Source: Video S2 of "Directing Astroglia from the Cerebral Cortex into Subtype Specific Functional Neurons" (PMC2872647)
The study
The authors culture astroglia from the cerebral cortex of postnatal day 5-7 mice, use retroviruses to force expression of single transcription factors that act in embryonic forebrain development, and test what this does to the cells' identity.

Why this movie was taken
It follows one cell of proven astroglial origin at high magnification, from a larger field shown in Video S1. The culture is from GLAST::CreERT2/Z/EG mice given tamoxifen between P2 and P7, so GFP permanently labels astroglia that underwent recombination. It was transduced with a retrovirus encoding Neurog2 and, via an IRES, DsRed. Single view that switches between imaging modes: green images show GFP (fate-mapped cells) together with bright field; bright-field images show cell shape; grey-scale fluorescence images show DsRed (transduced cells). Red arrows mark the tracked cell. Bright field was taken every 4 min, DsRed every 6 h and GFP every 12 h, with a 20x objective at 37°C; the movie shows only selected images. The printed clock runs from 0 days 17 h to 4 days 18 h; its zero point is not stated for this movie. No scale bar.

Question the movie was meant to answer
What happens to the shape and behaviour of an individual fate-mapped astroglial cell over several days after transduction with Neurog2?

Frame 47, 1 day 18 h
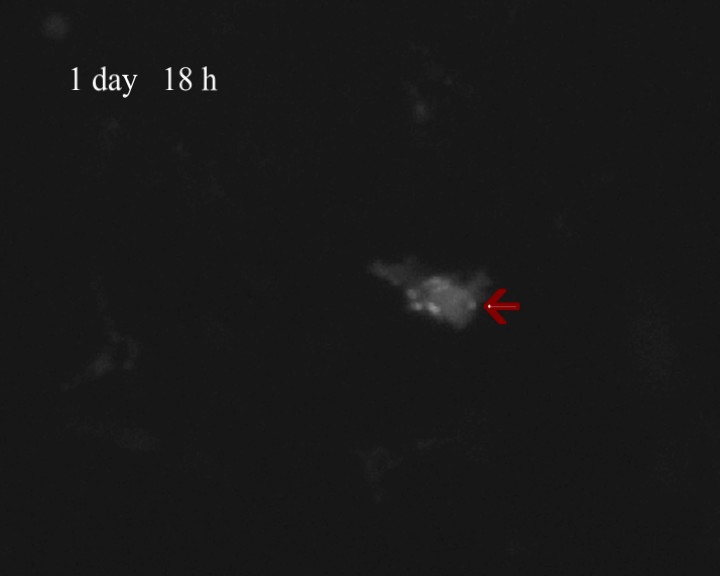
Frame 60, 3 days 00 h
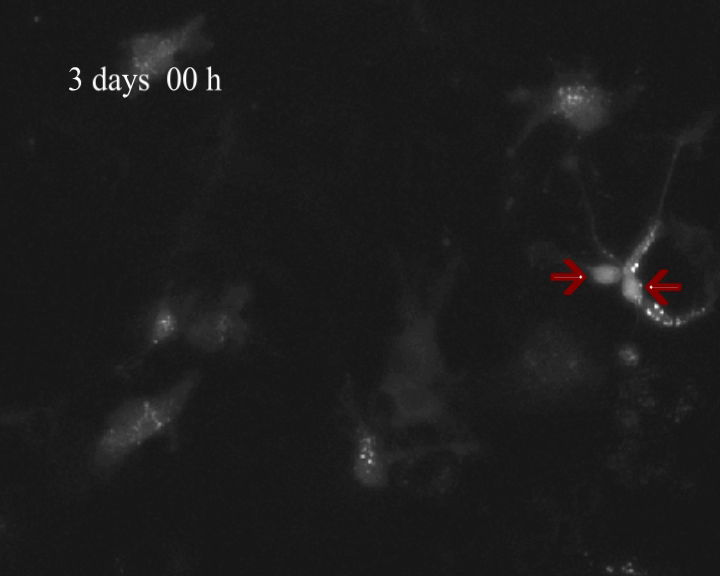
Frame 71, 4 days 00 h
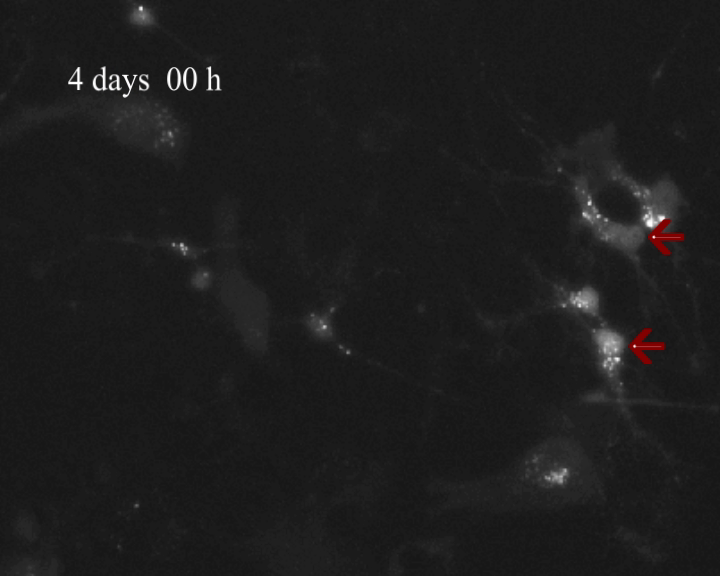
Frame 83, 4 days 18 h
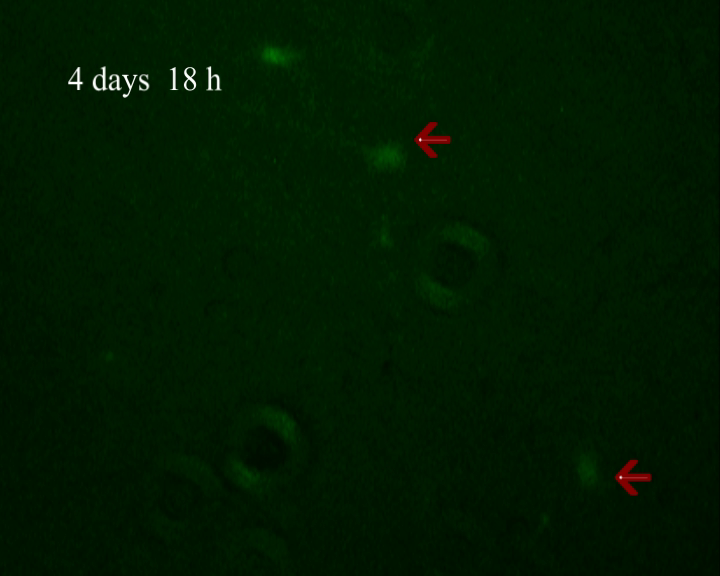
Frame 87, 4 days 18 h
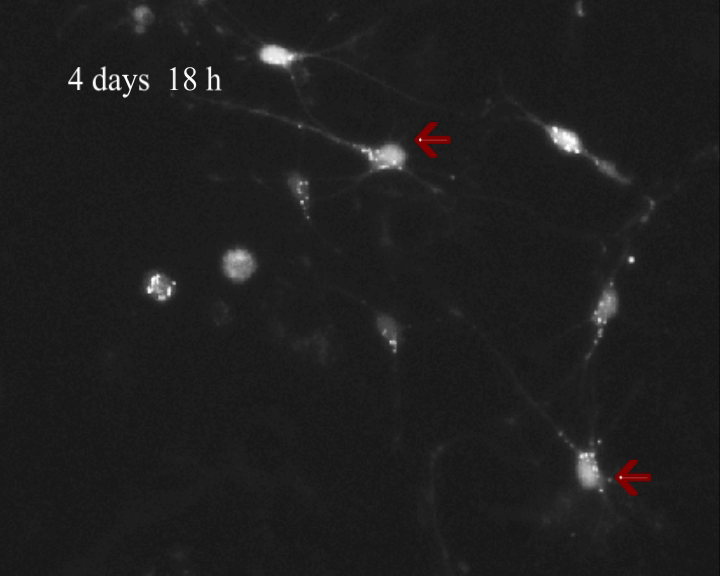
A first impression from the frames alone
The daughters stop separating when they change from bipolar spindles to multipolar cells. At 4 days 06 h both daughters are bright spindles with a dominant process. By 12 h their spacing has about doubled and both are rounder with several neurites. From 12 to 18 h they keep that form and the spacing hardly changes (rough reading from the contact sheets). Embryonic projection neurons usually pass from multipolar to bipolar before long-range migration and branch once they settle. Here the last step looks like a switch from migrating to neurite growth, possibly through redistribution of microtubules from one leading process to several. That link is inference. With 6 h sampling, a chance pause is possible.

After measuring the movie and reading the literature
Reprogrammed sister cells slow down, perhaps only briefly
In one film, two sister cells being turned from glia into neurons moved quickly apart and then slowed in the last six hours, but they had been as slow a day earlier and cell shape did not reliably predict movement, so a switch from migrating to growing branches is not shown.

The proposed switch from migrating to growing branches is not shown. It needs images after 4d18, a measured link between shape and movement, and a marker of cell polarity. The first and third do not exist here. The second I tested, and it gave no significant relation: soma aspect ratio did not predict movement over seven intervals (p 0.18-0.61), although seven is few.

What is there is a slowdown in one sister pair. Neurog2 turns cultured astroglia into neurons, and after the tracked cell divides its daughters move apart. Their spacing is 171, 356 and 372 px at 4d06, 4d12 and 4d18, and the vector between them changed by 186 and then 42 px. Both daughters, 2 of 2, slowed whichever of three references I used. The size varies: relative to a fixed dot the upper moved 117 then 40 px and the lower 75 then 4; relative to one neighbour, 143 then 12 and 81 then 34. The lower nearly halted relative to the dot; for the upper, a stop is uncertain.

The shape change is untidy. The upper soma rounded and had lengthened again by 4d18; the lower never rounded. More thin neurites are visible by eye, but automatic counting was inconclusive.

Three facts favour a pause. The last interval is second slowest of seven; the pair was slower at 3d12-3d18 (about 30 px). Shape reverses: the lower daughter was a spindle at 3d06, branched at 3d18 and a spindle at 4d06, and the single cell of Video S3 also alternates. And of two spindle-like neighbours, neither moved far: 40 and 34 px, and 2 and 20 px.

Against my reading, both cells slowed together, and by eye the four intervals with a spindle at either end had the most movement (p 0.03). I scored those shapes after seeing the numbers, so this is a lead only.

The paper does not discuss soma movement. Fig. 3D' shows the end state but skips 4d06 and 4d12; Figs 5, S1 and S4 show forms, not movement. The nearest work that I opened says that settling cortical interneurons become multipolar and stop translocating. What is left is one reprogrammed pair slowing for six hours.

My judgement, an inference, is fluctuating movement (about 70%). Cause is untested and no microtubule evidence exists. The authors' 4-min bright-field series, with shape scored blind and several landmarks, would decide it.

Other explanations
1. Reversible coupling, cells move mainly while spindle-shaped (about 12%, inference). For: the 4 of 7 intervals that I judged by eye to have a spindle at either end had the four largest changes (137, 73, 98, 186 against 30, 55, 42 px; 1 of 35 arrangements, p 0.03). It fits known biology. Against: I scored shape after seeing the numbers, so the p value is not a real test; measured aspect ratio gave no significant relation; both spindle-like neighbours were slow.

2. Terminal switch from migration to neurite growth, the reader's reading (about 12%, inference). For: both daughters slowed, 2 of 2; lower almost stationary with several neurites; relative to neighbour 1 the upper moved only 12 px. Against: relative to the dot the upper still moved 40 px; it re-elongated by 4d18; earlier slow phase and reversals; no later images.

3. Artefact of field shift or cell swap (about 5%, inference). For: the displayed window shifts and registration failed. Against: the spacing and separation vector are drift-free; neighbours allow the cells to be followed over 4d06-4d18; S1 shows the same layout at 4d06 and 4d12; both are GFP-positive at 4d18 in Fig. 3D.

4. Sister repulsion that fades with distance (about 1%, inference). The pair separated, rejoined and separated again, against steady repulsion; not tested further.

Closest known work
NEAREST: PMC4389351 (opened for passages): review; when cortical inhibitory neurons settle they become multipolar, their somata "do not translocate", and they "appear to terminate their migration and lose front-rear polarity". Same: bipolar-to-multipolar change with halted soma. Differs: embryonic-born interneurons in tissue. Left as new: only that one Neurog2-reprogrammed sister pair slowed for one 6 h interval while its shape partly changed.

PMC10393276 (opened for passages): olfactory-bulb newborn neurons are bipolar while migrating and branch after stopping; PlexinD1, Rac1, RhoJ. Same idea with mechanism; different cells.

PMC4231986 (opened for passages): multipolar cortical cells move erratically (2-4 um/h), then become bipolar and migrate. Shape and movement linked, opposite order, in tissue.

PMC3383999 (opened for passages): Neurog2 promotes cortical migration through Rnd2, needed to leave the multipolar stage. Same factor; not reprogrammed astroglia.

PMC4509553 (opened; terms for time-lapse and migration gave no match): Neurog2 or Ascl1 astrocyte reprogramming.

Searches on live imaging of reprogrammed glia returned no title or abstract measuring shape against soma movement.

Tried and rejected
- Global phase correlation and debris voting for drift: failed; replaced by the separation vector, one dot, and two neighbours as extra references.
- Shape-movement link by measured aspect ratio: no significant relation.
- Eye-scored link, p 0.03: set aside as post hoc.
- Automatic neurite crossings: register the S3 cell gaining branches (4d06 3/3/3, 4d12 4/7/6) but depend too much on threshold for dim S2 neurites.
- S3 drift correction: spurious matches; no S3 speeds reported.
- Extra S1 cells: scale and 6 h identity too coarse to count.
- No micron values: the movie has no scale bar.

